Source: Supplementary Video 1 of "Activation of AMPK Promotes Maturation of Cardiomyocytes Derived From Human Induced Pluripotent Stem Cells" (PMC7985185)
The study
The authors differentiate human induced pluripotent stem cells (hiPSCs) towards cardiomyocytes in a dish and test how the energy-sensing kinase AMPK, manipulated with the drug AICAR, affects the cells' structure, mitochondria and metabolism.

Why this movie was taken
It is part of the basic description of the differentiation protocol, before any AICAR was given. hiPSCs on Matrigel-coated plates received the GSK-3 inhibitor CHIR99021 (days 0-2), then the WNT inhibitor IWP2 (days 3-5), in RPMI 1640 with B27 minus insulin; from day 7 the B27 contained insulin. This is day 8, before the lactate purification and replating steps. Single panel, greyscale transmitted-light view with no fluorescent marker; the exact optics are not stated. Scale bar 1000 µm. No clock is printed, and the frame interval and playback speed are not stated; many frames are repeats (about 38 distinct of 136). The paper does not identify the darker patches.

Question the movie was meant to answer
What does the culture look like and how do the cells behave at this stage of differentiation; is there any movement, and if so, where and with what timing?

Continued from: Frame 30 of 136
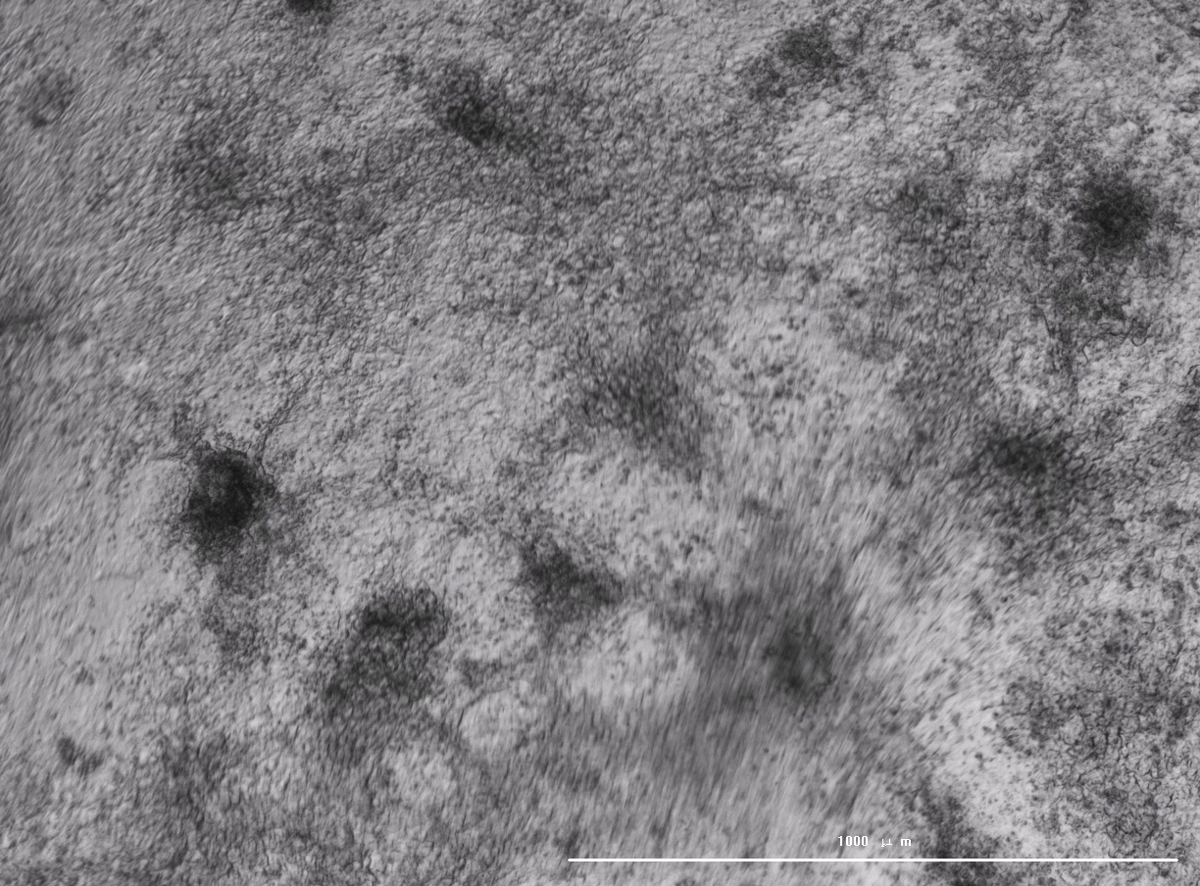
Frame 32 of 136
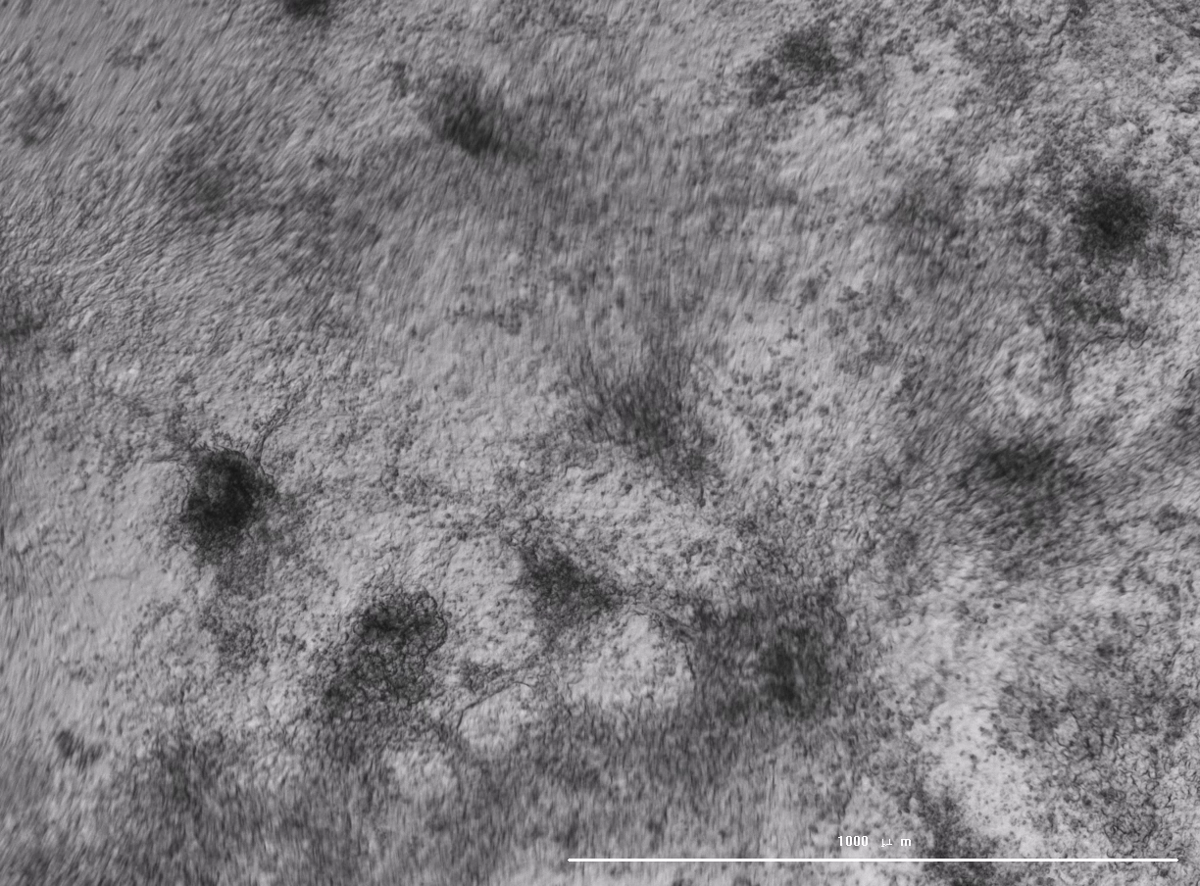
The contraction that started in the last frame is now reaching peak shortening around the central-lower patch and carrying the upper sheet with it, while the lower left already lets go. The central-lower patch moves only about 20-25 µm further, toward the lower part of the field. Cell outlines return in and above it, so tissue there has nearly stopped, as expected when force from shortening sarcomeres balances the pull of stretched neighbours.

Meanwhile, cells in the upper centre and around the right-hand patch become streaked as they are drawn in by roughly 15-25 µm, and upper-left tissue shifts more than 25 µm further outward. Lower-left cells are streaked as well, but the small clump there is returning toward the upper part of the field by about 15-20 µm. Dark, thread-like lines become clearer beside the left clump and between the lower patches; these may be strands pulled taut or creases in compressed tissue.

The previous beat followed the same order, with the lower left first and the upper sheet last, so the delay is probably built into the tissue, through slow conduction across weakly coupled cells or gradual mechanical stretching. The left and upper-right clumps again stay nearly still; lacking contractile cells or being firmly anchored would both explain that.

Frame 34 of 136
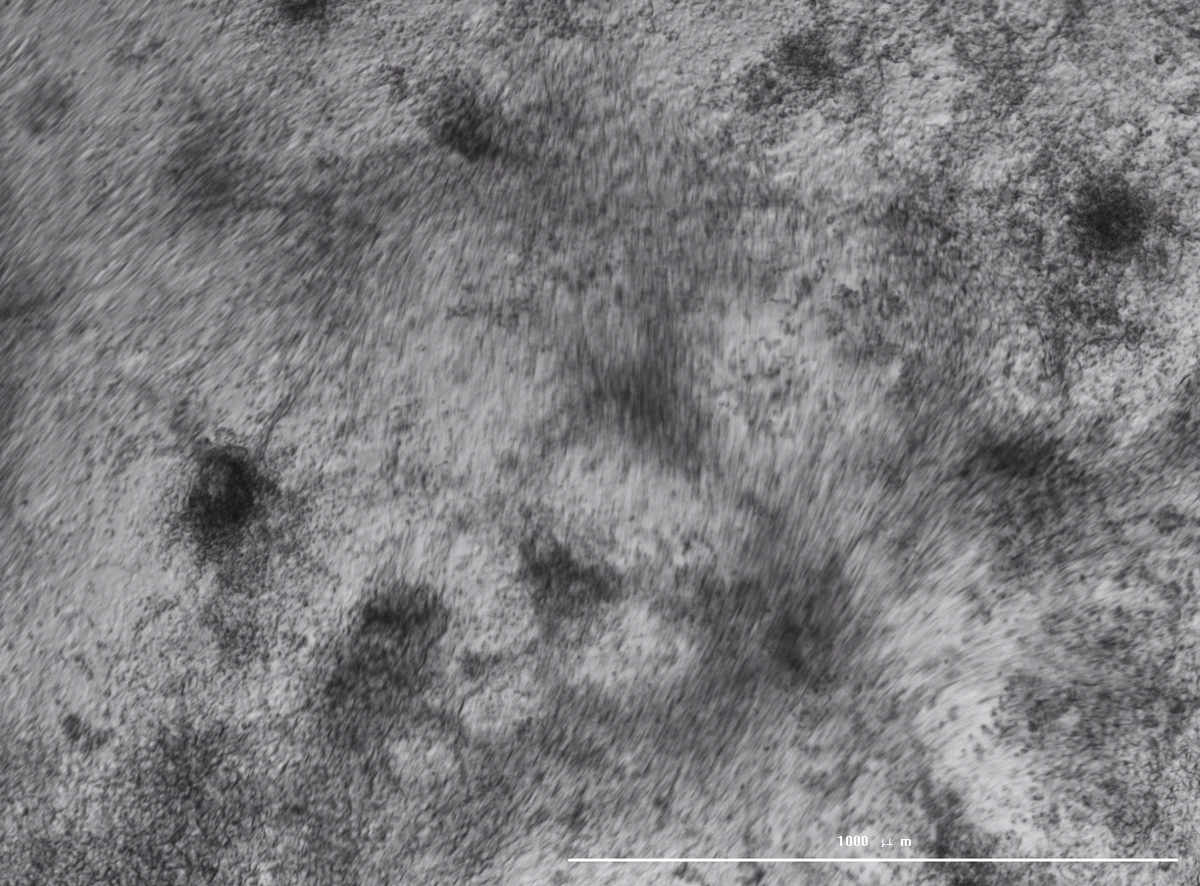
The contracted tissue is letting go again, from the lower sheet upward. The central-lower patch recoils about 50 µm toward the upper part of the field, the central patch follows by almost 30 µm and the right-hand patch by only about 15 µm. Streaks radiate around the central-lower patch, while upper-left tissue moves about 20 µm inward, reversing its earlier stretch. As Ca2+ falls and cross-bridges detach, stored elastic tension is probably pulling the sheet back.

Lower-left cells are already crisp while the central and upper-left regions still move. The dense patch in the upper centre is even carried about 10 µm further in the contracting direction, and tissue towards the upper right likewise, so those parts have not yet turned back. The left and upper-right clumps nearly stay put, which rules out dish movement. The thread-like line between the lower patches is no longer distinct; a fold opening as compression eases would fit, but blur could hide it.

This is the third such recoil, each about 15-16 file frames after the last, so the rhythm looks regular. Peak shortening is brief compared with the slow interval between beats.

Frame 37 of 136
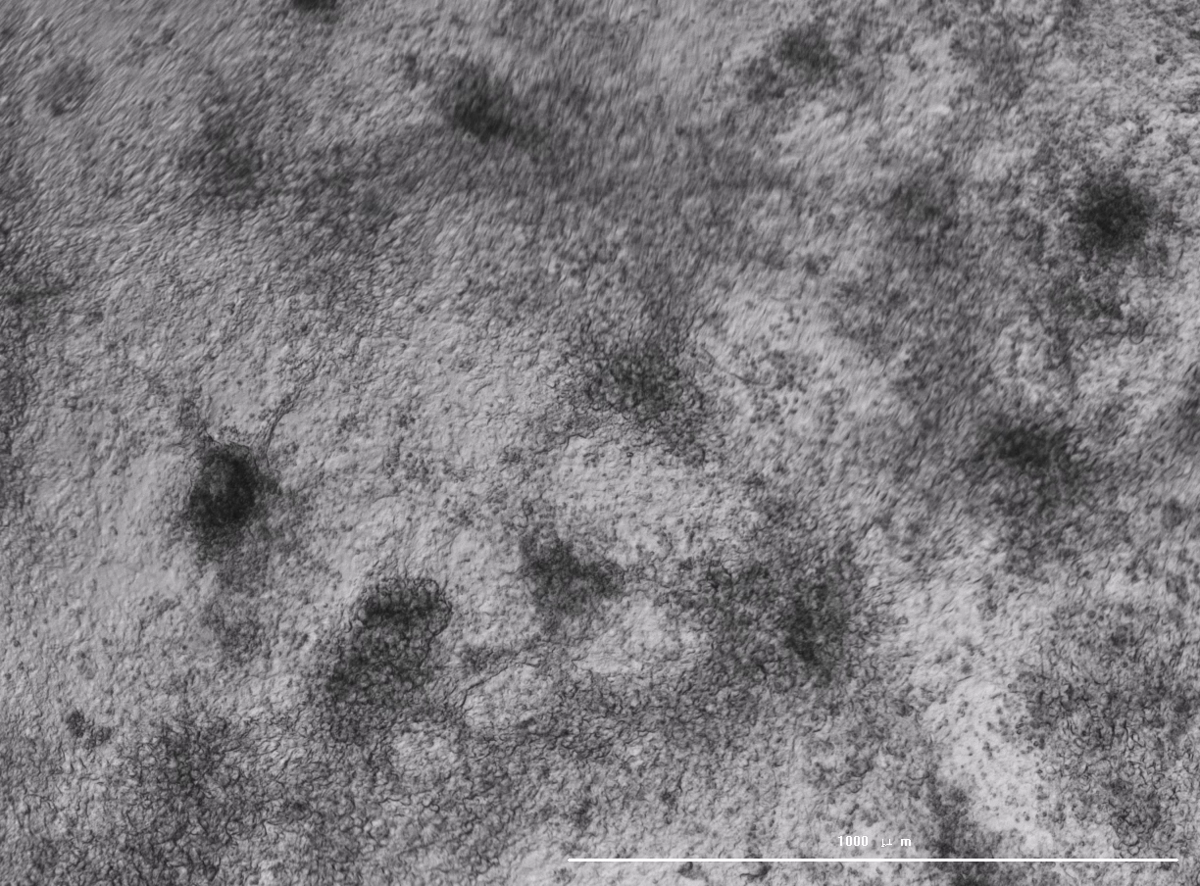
The cardiomyocytes are finishing relaxation, again from the lower and central sheet outward. The central and central-lower patches have become crisp enough to show individual cells after moving a further 20-30 µm toward the upper part of the field, so little active tension probably remains there. As after the last beat, this carries the central-lower patch almost 30 µm past its pre-beat position. Upper-left tissue is still moving inward, by about 40 µm, and the dense patch in the upper centre makes most of its return in this one image. Cells there and toward the upper right are obliquely smeared, as they were at this stage of the previous beat. The lag therefore recurs from beat to beat, which fits a fixed feature of the tissue: later activation and repolarisation, or slower passive recoil of tissue far from the main contracting area. The movie cannot separate these.

The thread-like line between the lower patches is visible again although the sheet is nearly relaxed, so blur probably hid it in the last frame. That weakens my suggestion of a fold opening as compression eased, and favours a lasting strand or tissue boundary.

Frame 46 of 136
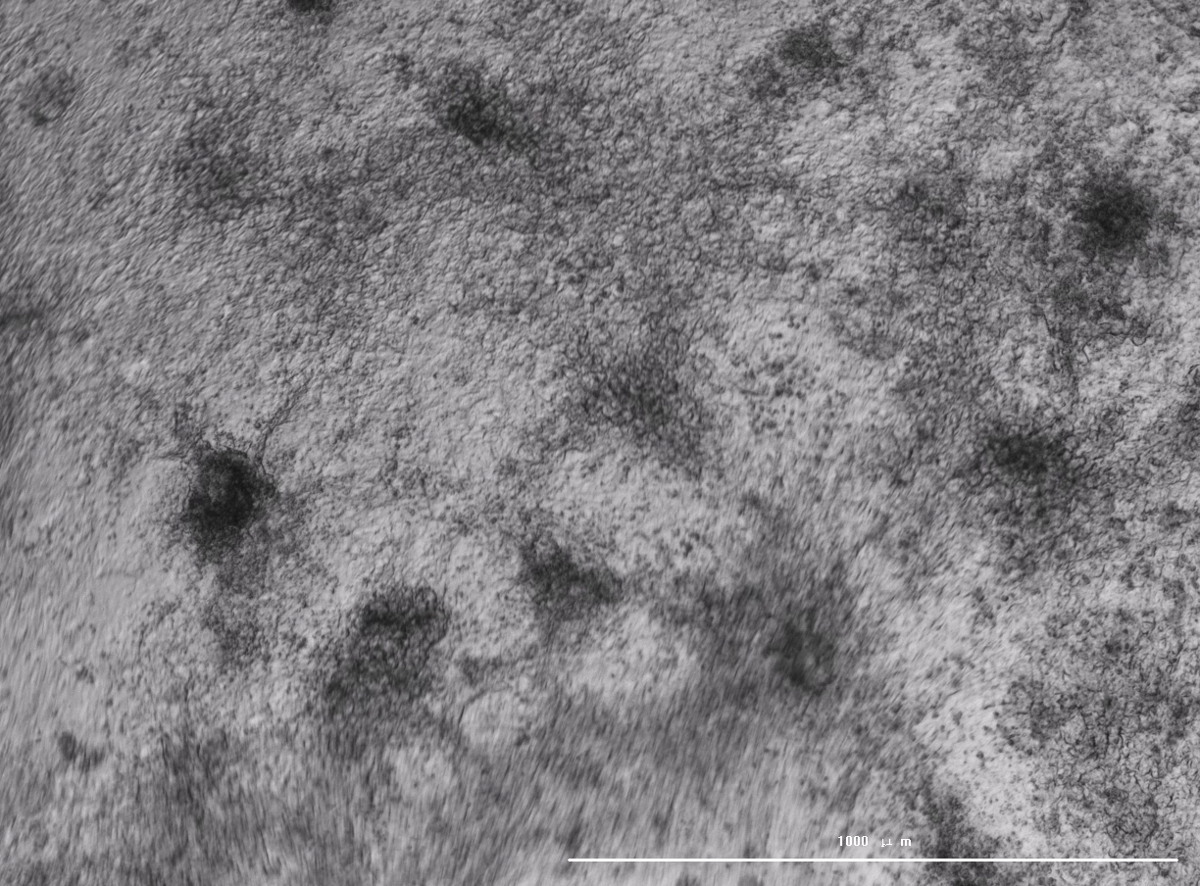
The cardiomyocytes complete diastole and fire another beat, the third onset seen, again about 16 file frames after the last. This equal spacing fits one dominant pacemaker region, though it gives no rate in seconds. The upper sheet is the last to sharpen. The whole sheet then creeps back slowly with crisp outlines, the central-lower patch by more than 25 µm, until one distinct image catches that patch moving only about 10 µm more toward the lower part of the field, streaked all around. The beat has therefore been caught early in its upstroke.

At this early moment lower-left tissue is ahead: its cells are drawn into long streaks, and a small clump there has moved about 15-20 µm the same way, which is most of its usual excursion, whereas the central-lower patch has covered only a fraction of its own. That weakens my placing of shortening just in or below the central-lower patch; the pulling tissue probably extends along, or beyond, the lower edge of the field. Left-margin and upper-left cells also move outward by about 10 µm, while upper-centre and right-hand cells stay crisp, as expected if they join later through delayed excitation or passive stretch. The left clump remains anchored.

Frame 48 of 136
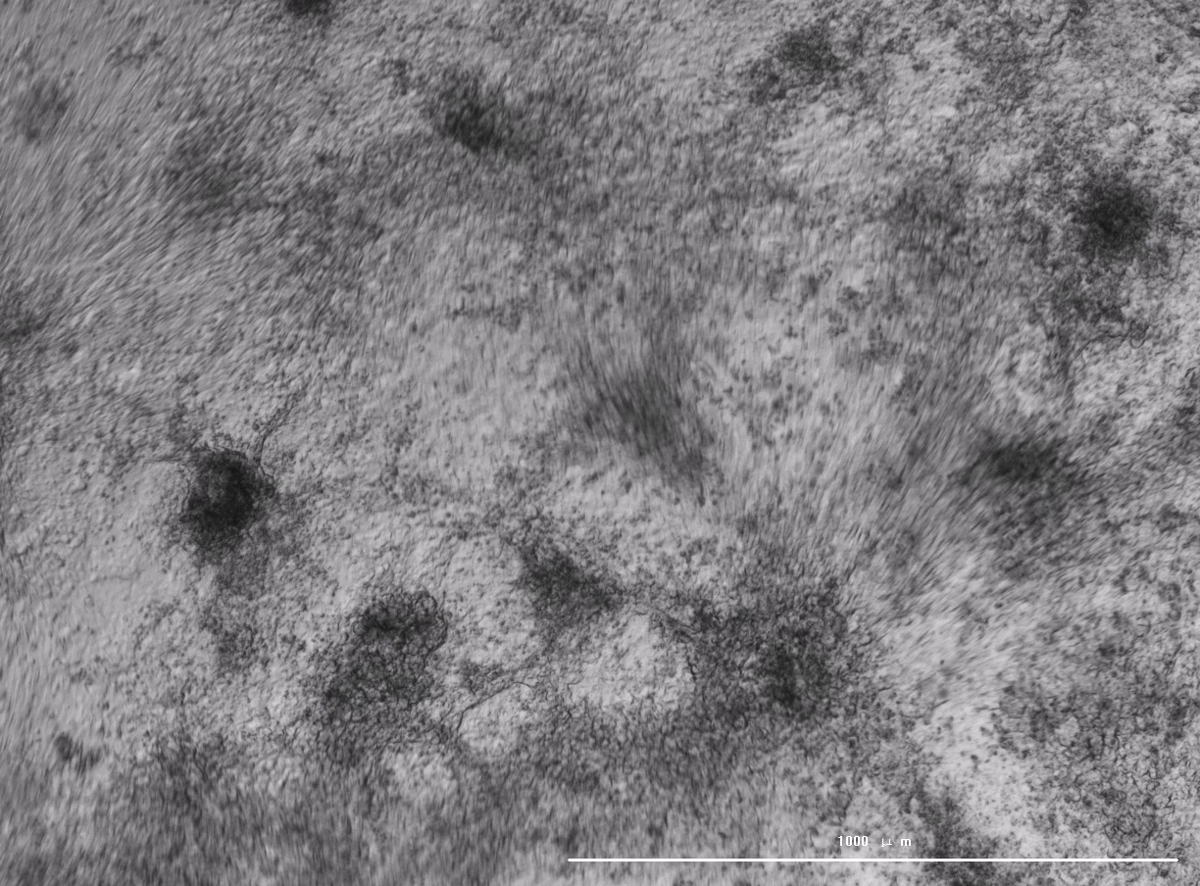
Contraction reaches its peak in the lower sheet while the central and right-hand tissue is still moving. The central-lower patch travels about 40 µm further toward the lower part of the field and turns crisp, so shortening there is probably balanced by the pull of stretched neighbours. Around it, streaks fan in from the central and right-hand patches, each of which follows by only about 20 µm.

The tissue between the central-lower and right-hand patches is therefore being stretched, by about 15 µm along the line joining them, while tissue just below the central-lower patch is slightly compacted. The stretched part is probably passive at this moment or activated late, with its sarcomeres not yet opposing the pull. Upper-left cells are also strongly smeared and shift a further 15-20 µm outward, consistent with a second pulling region beyond the field. The small lower-left clump has stopped advancing and starts back.

The left and upper-right clumps remain still. This third repeat of the same sequence strengthens the case for fixed coupling or mechanics; the threads sharpening again between the lower patches fit tissue halted at peak shortening.

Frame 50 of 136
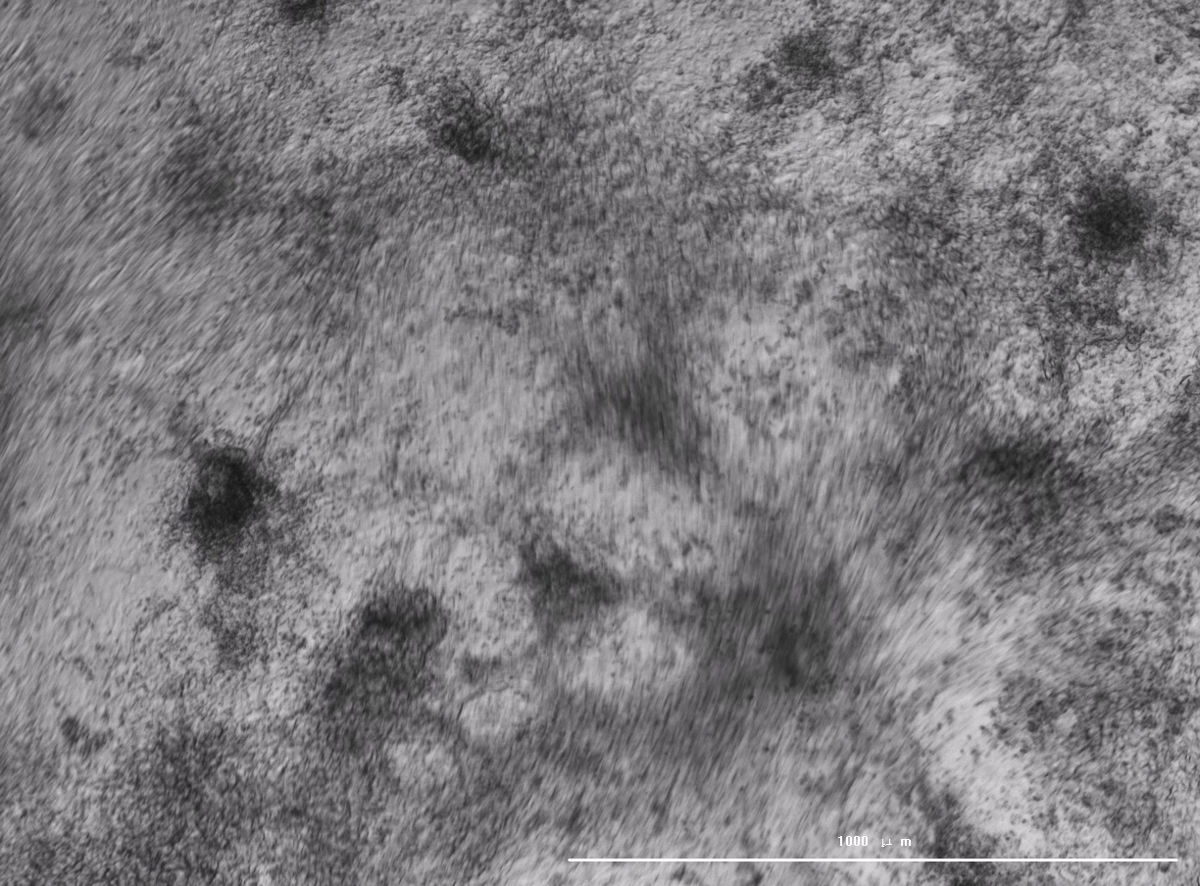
The lower tissue begins to relax while the upper sheet is still near its peak excursion. The central-lower patch springs back about 40 µm toward the upper part of the field and becomes strongly streaked with its surroundings, while the central patch follows by only about 15 µm and the right-hand patch hardly moves. Falling Ca2+ and cross-bridge detachment probably release the patch, and stretched neighbours pull it back.

Lower-left cells are crisp again after returning by almost 30 µm, and cells along the left margin have also turned, moving about 20 µm back. In the upper centre, by contrast, the dense patch shifts a further 20 µm or so toward the lower left and sharpens, so it has probably just reached its turning point. Upper-left tissue further in from the margin makes almost no net movement despite its streaks, so it may be reversing within this interval.

Recoil starting below and along the left margin before the upper region has turned back suggests a phase delay running from the lower sheet upward, rather than one pull felt everywhere at once. Later electrical activation of the upper sheet would explain it, as would viscoelastic lag. The left clump stays anchored.

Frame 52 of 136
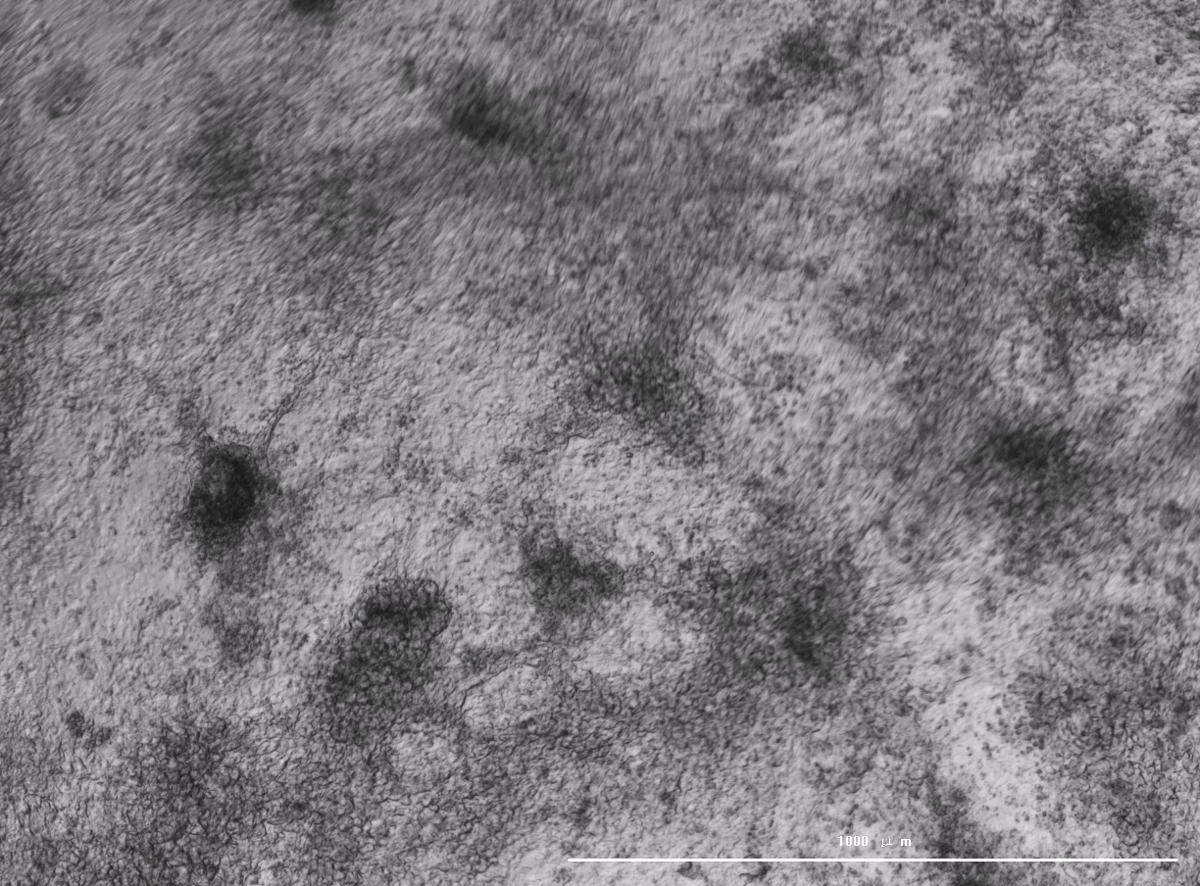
The upper sheet now relaxes, one distinct image after the lower sheet began to, so the phase delay seen at the last turning point was real. Upper-left tissue moves about 45 µm back inward, toward the upper right, and the dense patch in the upper centre reverses its last shift by roughly 35 µm. Both are obliquely streaked, as is tissue around the right-hand patch, which recoils about 30 µm.

The central-lower patch meanwhile completes its return with another 35 µm or so, passing its pre-beat position, and it and the lower-left cells show crisp outlines. Tension there has probably largely gone, with cross-bridges detached as Ca2+ falls.

The left clump stays fixed, so the moving tissue flows around an anchored point. Because left-margin cells turned back with the lower sheet, a separate late group beyond that margin is not needed to explain the lag; a delay that grows toward the upper part of the field is the simpler reading. Excitation arriving later there through weakly coupled cells would produce it, but slow viscoelastic recoil would too.

